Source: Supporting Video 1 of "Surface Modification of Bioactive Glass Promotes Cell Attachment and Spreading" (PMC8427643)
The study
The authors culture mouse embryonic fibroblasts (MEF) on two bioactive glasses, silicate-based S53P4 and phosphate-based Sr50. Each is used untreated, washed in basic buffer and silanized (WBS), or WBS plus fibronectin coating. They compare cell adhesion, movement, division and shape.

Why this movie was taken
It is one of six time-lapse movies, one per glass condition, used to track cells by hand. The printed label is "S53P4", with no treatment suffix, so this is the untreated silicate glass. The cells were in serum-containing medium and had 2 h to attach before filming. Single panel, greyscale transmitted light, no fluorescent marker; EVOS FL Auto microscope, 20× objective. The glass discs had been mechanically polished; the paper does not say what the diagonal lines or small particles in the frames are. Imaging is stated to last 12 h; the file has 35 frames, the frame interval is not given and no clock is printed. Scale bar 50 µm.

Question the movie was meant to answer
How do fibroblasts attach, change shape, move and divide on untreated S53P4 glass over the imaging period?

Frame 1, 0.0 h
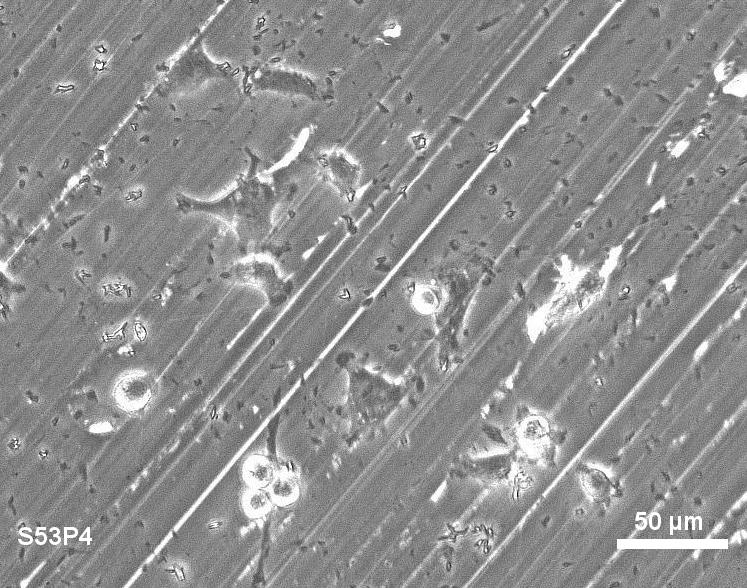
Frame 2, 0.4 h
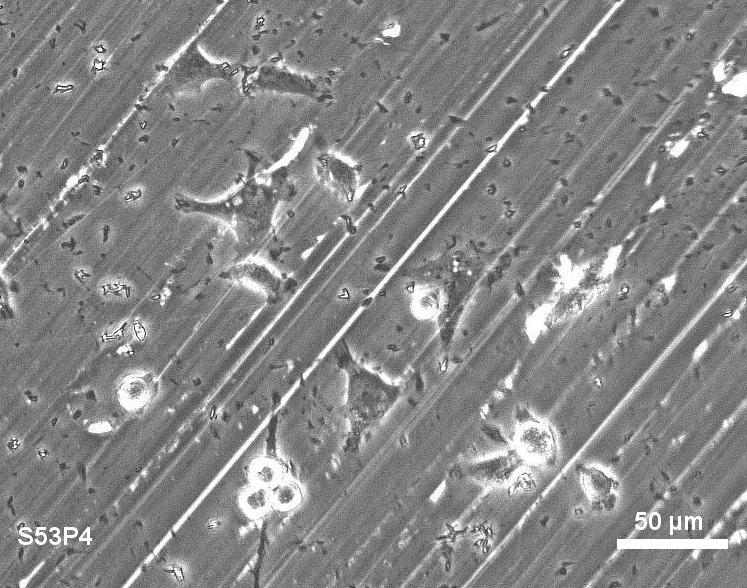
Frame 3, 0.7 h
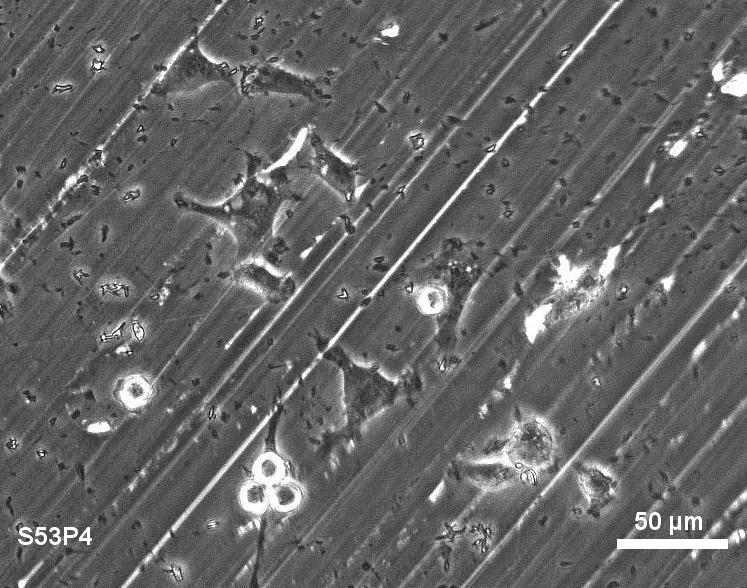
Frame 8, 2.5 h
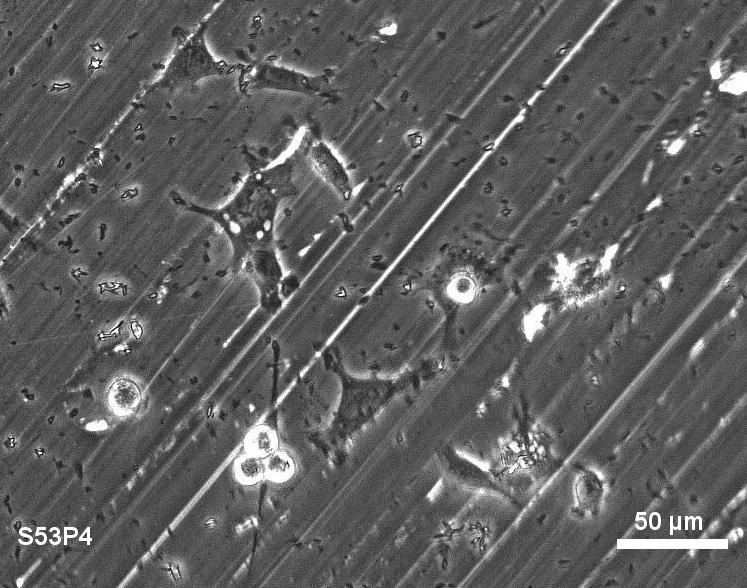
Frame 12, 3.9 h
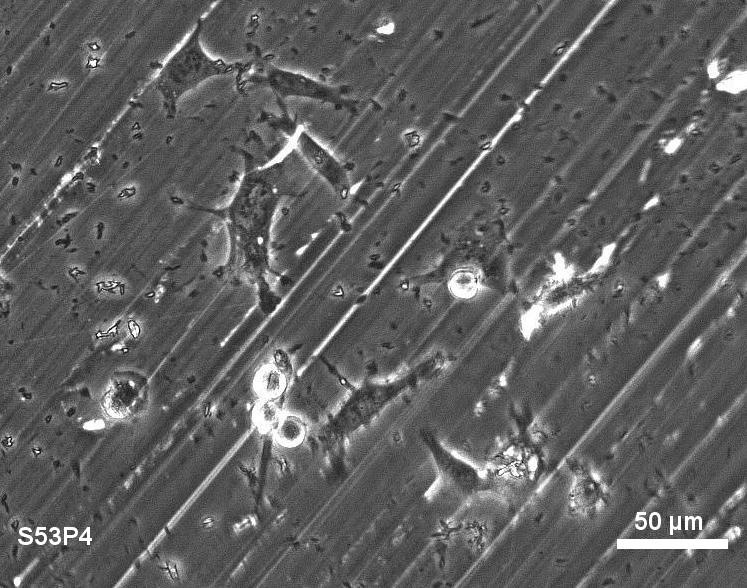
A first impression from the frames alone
Three round cells stay together for 12 h while being transported, reversed and reshaped by a probable carrier cell. Seen: three halo-bright bodies keep together from 0 to 12 h while the group advances, reverses, jumps back at 7.8 h and swings from triangle to chain. Processes lead or trail the motion while the round bodies show no protrusions of their own. Established: ordinary mitosis does not last 12 h, and live fibroblasts normally spread within hours on an adhesive surface. Inference: the trio is carried as cargo and prefers, or is stuck to, another cell's dorsal surface instead of the glass. The members could be dead cells, live cells denied access to glass, or cells partly engulfed (entosis-like), which is favoured in weakly adherent populations elsewhere. Hand tracking of these bodies would score them as migrating cells, so this matters for the motility numbers the movie was made to give.

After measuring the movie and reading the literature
Unspread round cells appear carried by fibroblasts
Three unspread round cells stay grouped for 12 hours on bioactive glass and move back and forth, probably because they are stuck to a crawling fibroblast that is mostly hidden beneath them.

What is missing comes first: nothing in this film shows height, membrane ownership or viability, and my attempts to test whether process length predicts movement failed. Carriage is therefore inferred from motion and shape.

What is seen is solid. On untreated S53P4, one group of three round, halo-bright cells stays together from 0 to 12 h. Registered on static scratches (residual 0.2 px or less), it rests for about 2 h, advances about 31 µm, retreats about 29 µm, advances again, then jumps 41 µm within one interval at 7.8 h. It later unrolls into a chain. Member identity is uncertain in frames 23-27, where two and then four bodies are visible.

Dark processes leave the group on opposite sides, and at the jump the upper one vanishes while the group lands near the former lower end. This looks like a stretched fibroblast letting go at one end. A clearer case is in the same film, where one round cell accompanies a visible spread cell and moves 55 µm net in frames 1-28.

The count is small and hand-picked. Three of four round bodies or groups touching a spread cell moved more than 25 µm; none of three solo round cells moved more than 12.1 µm. Against this, the S53P4-WBS rider reached only 10.8 µm, and the Sr50 rider was apart from its carrier in two viewed frames. An earlier, faulty tracker gave solo cells speeds like those of riders. I put carriage at about 75%.

The riders' state is open. Fig 3a shows two round bodies on one S53P4 fibroblast with DNA and paxillin signal but hardly any filamentous actin, which favours dying cells, though these are not the filmed ones. Against death, one S53P4-WBS rider and one Sr50-WBS solo cell spread after many hours, and the top trio member dims at 12 h. One member bears a granular cap at about 4-6 h, so the round bodies are not featureless.

The text I read does not describe passengers or say how clusters were tracked. Figs 2 and 3 were opened; Figs 1 and 4 were not. The nearest known work is the gathering of dead cells by astrocytes (PMC3312890) and adhesion of cancer cells to fibroblast surfaces (PMC6342997). What remains new is one filmed example on bioactive glass. An effect on the published motility is not shown: the trio's 0.40 µm/min is near the plotted mean.

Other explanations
(a) A self-moving loose clump, with processes belonging to the round cells: about 17%. For: carrier body mostly hidden, no z, blebbing cap on one member. Against: processes are not tied to one member as the group rotates; the main single rider has a plainly visible carrier. (b) Entosis or engulfment: about 5%; no cell seen inside another, but z is unknown. (c) Mitotic daughters: about 3%; round for 12 h and no division of members seen. The carrier's apparent rounding in frames 23-26 could be a division attempt, untested. (d) Drift, splice or stage jump: excluded by static residuals of 0.2 px or less. (e) Riders alive but kept off the glass: about 45% within the leading reading; not separable from dying riders in this file.

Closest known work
Nearest opened: PMC3312890 (passages): astrocyte processes adhere to dead cells and gather them, with many corpses surface-attached at 1 day. Same: a living spread cell holds and moves round cells. Differs: astrocytes that do not migrate, confirmed corpses, engulfment. PMC6342997 (opened, passages): cancer cells adhere to fibroblast sides and apical surface through α5β1-fibronectin and crawl along them; same adhesion to fibroblasts, but riders move themselves. PMC8427643 (opened): Fig 3a depicts similar attached bodies without following them. Not opened: PMC5505699 (mitotic entosis, search opening only), PMC2858025 (errors of manual tracking, search opening only). Left as new: only a filmed example in fibroblasts on bioactive glass of a group moved back and forth for 12 h. Seven or so word searches cannot establish absence from print.

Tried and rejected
Process length against displacement: Spearman 0.42 (p = 0.055) with start-of-step length, -0.12 with end-of-step, and -0.17, cyclic-shift p = 0.67, i.e. not in favour of process-led motion; overlays show masks catching background ghosts, so none is used. The first tracker for other round cells gave solo cells 0.25-0.44 µm/min, as fast as riders, and the Sr50 rider 0.53; its end points lay away from the cells or its peak wandered, and for the main single rider it started at the wrong place. It was replaced after seeing these results by component tracking (solos 0.09-0.11, riders 0.23-0.24 µm/min); part of the solo speed is threshold jitter. Simple tracking lost the main single rider in frames 27, 29 and 30. Bias in published motility is not shown: trio 0.40 µm/min is near the plotted mean of about 0.43, the single rider is lower, and tracked cells are not identified.

